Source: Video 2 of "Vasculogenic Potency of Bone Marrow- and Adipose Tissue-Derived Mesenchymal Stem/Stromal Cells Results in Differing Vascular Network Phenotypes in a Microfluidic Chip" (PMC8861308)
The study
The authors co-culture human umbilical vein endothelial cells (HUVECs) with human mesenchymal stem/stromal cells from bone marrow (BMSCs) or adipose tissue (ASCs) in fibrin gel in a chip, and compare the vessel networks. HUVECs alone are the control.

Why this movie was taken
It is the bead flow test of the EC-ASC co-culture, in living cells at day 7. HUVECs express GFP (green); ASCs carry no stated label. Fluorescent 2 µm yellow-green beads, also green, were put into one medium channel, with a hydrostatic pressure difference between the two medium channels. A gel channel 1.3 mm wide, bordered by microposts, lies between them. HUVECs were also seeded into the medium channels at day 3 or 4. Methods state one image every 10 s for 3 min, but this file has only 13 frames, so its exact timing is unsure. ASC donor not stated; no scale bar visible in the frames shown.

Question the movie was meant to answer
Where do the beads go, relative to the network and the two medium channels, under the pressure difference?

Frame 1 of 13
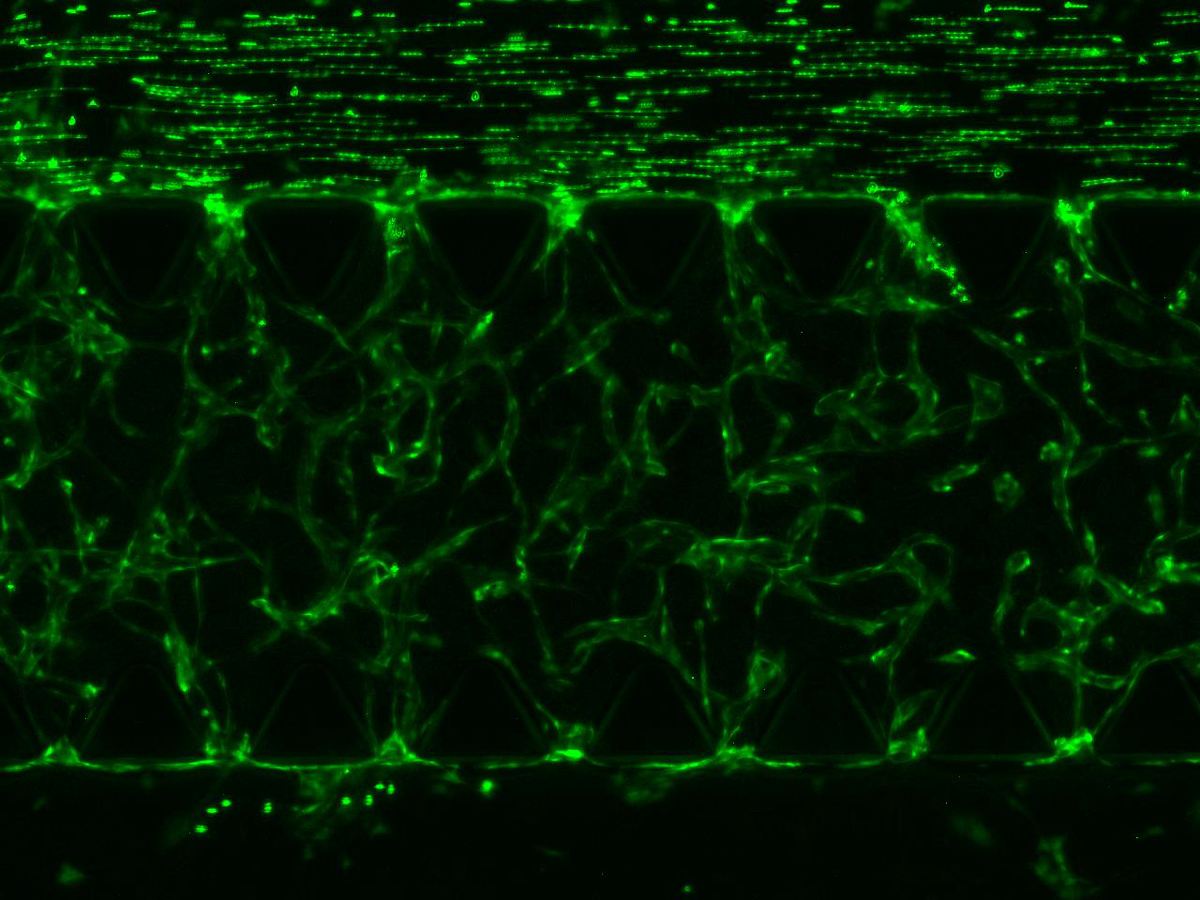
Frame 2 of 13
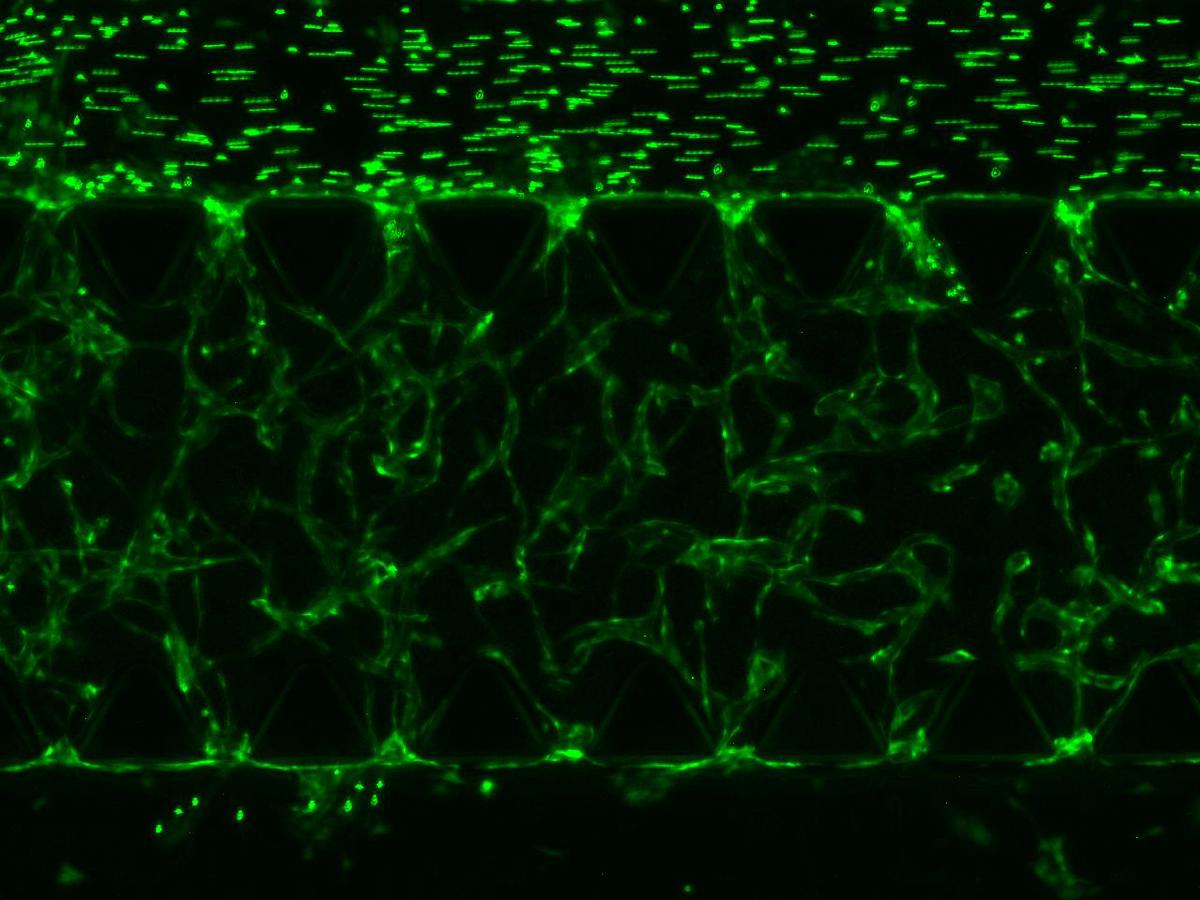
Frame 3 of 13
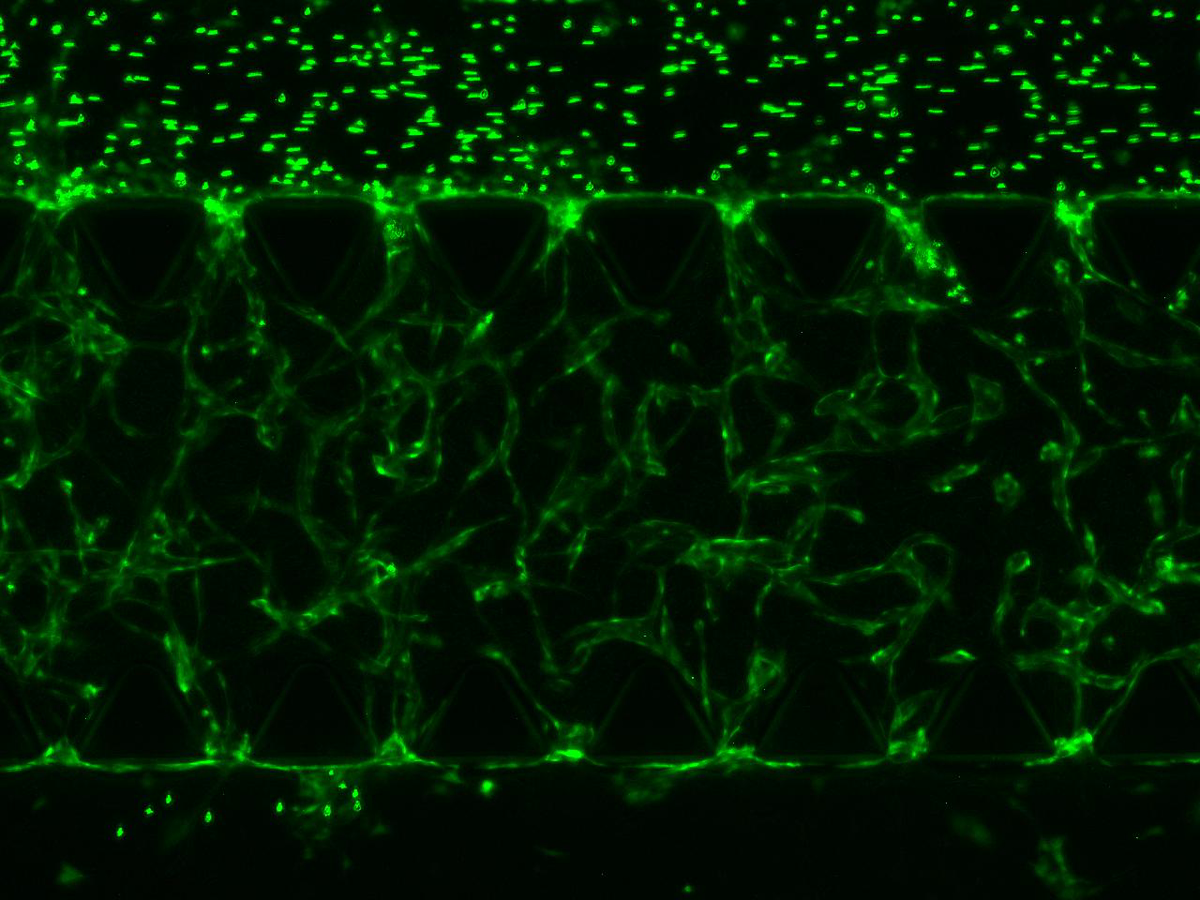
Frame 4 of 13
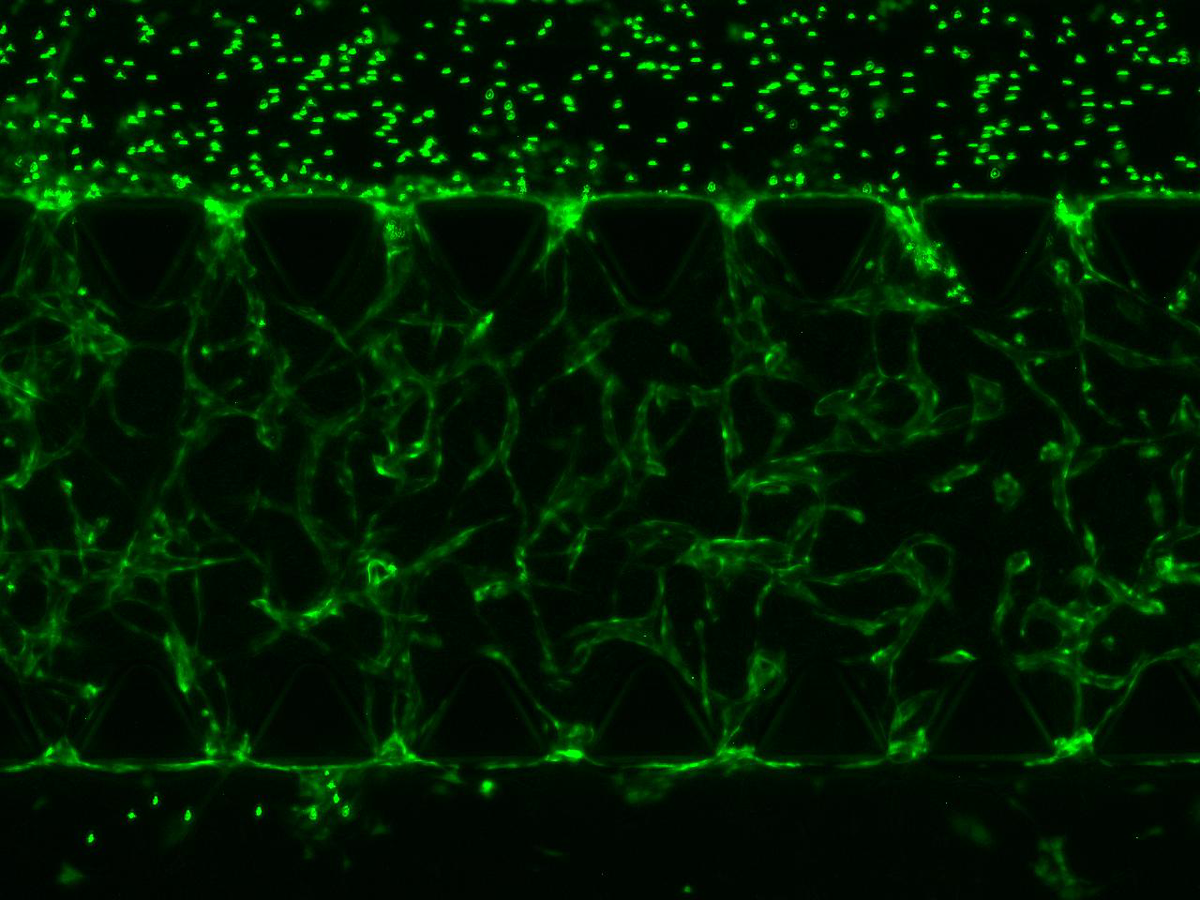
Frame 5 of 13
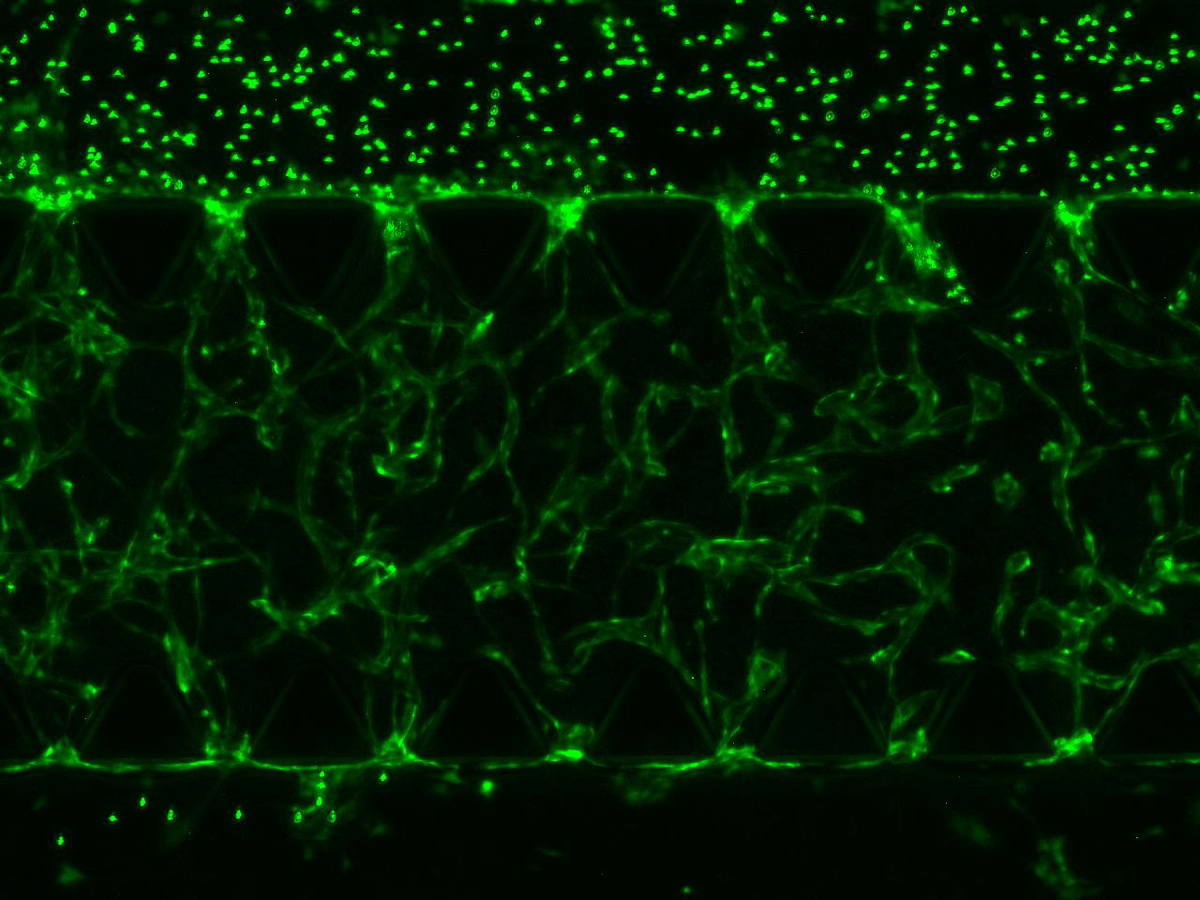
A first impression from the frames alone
Bead transport is confined to about one inlet and one outlet of a much more extensive endothelial network. Seen: streaks recur along one set of branches, and beads emerge repeatedly at only one opposite-channel gap, although GFP-positive branches reach most gaps. Established: flow through a tube depends very steeply on its radius, so a few wider connected lumens can take most of it. Inference: GFP morphology here overstates perfused connectivity. Many branches may be lumen-free, blind or too narrow for 2 µm beads, or may carry fluid without beads.

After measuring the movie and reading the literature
Beads cross the vessel network by one route
In the one adipose-cell chip filmed, beads were seen crossing the endothelial network by one route with one exit among seven visible gaps, which the paper already reports as "a couple entry points and only one exit point".

Untested first: this file has no fluid tracer, no lumen section and no pressure reversal, so why most branches carry no beads cannot be settled here. What is seen concerns one chip and one field.

The movie asks where 2 um beads go in an endothelial network grown with adipose stromal cells. With the static GFP signal removed, beads cross by one visible route: in at the second upper gap, through a stretch seen only dimly, round a small arch, and out at the lower gap near x~400. One of seven lower gaps carries moving beads; the other six stay at zero at thresholds 14-30, also with every second frame removed. Of 14 new bead tracks in the lower channel, 13 begin near that gap and one is a one-frame detection at a static spot. Three beads already downstream in frame 1 have an unseen origin. One correction: upper gap 6 also takes beads, which pile up and are not seen to go on.

The companion movies contrast, less cleanly than I first wrote. In the bone marrow co-culture five of seven lower gaps exceed the range of the endothelial-only movie at a strict threshold, but only three on the last 13 frames; my earlier six of seven used a threshold that also fired in the endothelial-only control. Neither movie is a repeat of this condition.

My skeleton-share figures (about 5% for the route, 7-12% for all bead signal) are rough: the same measure gave 43-78%, and 12-25% after filtering, in endothelial cells alone, where no through-route is seen. They should not be used as perfused fractions.

The likeliest cause is that few open lumens run unbroken between the channels. The paper supports this for the condition: central regression from day 5 in the same donor and empty basement-membrane sleeves in another. Against it, Figure 2 describes interconnected, hollow vessels at day 6. The gap 6 beads line a post edge and may lie in a gel defect. Narrow branches as a general cause fit poorly with a mean diameter of 45 um. A shunt, or fluid passing without beads, remains open; dextran in another chip shows uneven luminal flow.

None of this is new. The Results describe this movie as having "a couple entry points and only one exit point", the supplement repeats it, and the Discussion says function must be tested as well as staining. PMC6944695 makes the same methodological point.

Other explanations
(a) Hydraulic shunt: other lumens are continuous but one path takes nearly all flow (about 15%). For: steep radius dependence (established). Not tested here; beads held at gap 6 show only that this gap has no passage for beads. (b) Fluid passes other branches but beads do not (about 10%). For: at day 7 dextran fronts were uneven, with luminal flow (Supplementary Figure 6), so fluid and beads can differ. Against: that panel is from BMSC 1 or ASC 3, not labelled which, and is another chip. (c) Missed exits (about 5%). For: part of the true route is only dimly seen; 3 beads of unseen origin in frame 1; the field is part of the chip. Against: 13 of 14 new tracks begin near the one exit, the other at a static spot. (d) Drift or duplicate frames: excluded.

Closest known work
PMC8861308 (source, text passages and figures opened): same movie, same result stated. PMC6944695 (opened in passages): EC networks with fibroblasts or pericytes in fibrin chips, 2 um beads; says flowing beads through each inlet and outlet pore is more accurate than judging anastomoses by eye. Same principle, other stromal cells. PMC6209673 (opened in passages): ASC versus BMSC with ECs in fibrin, lumens in both, denser ASC networks from day 14; no bead flow in the passages read. PMC8705798 (opened in passages): ion-current perfusability assay, no ASC. Left as new: only the gap count and route trace for one chip.

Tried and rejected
Share of network perfused: rejected as a measure; EC alone gives 43-78% and 12-25% with brief signal only. Gap test at threshold 14 for counting Video 1 exits: rejected, because EC alone gives up to 30 of 75 rows; replaced by threshold 30 against the EC-alone range. Subsampling every second frame left the ASC result unchanged. The "first 13" and "last 13" rows for the ASC movie are the same 13 frames, so not independent checks. Gap 6 as proof of a blind lumen: withdrawn. Drift and duplicate frames: none to matter.

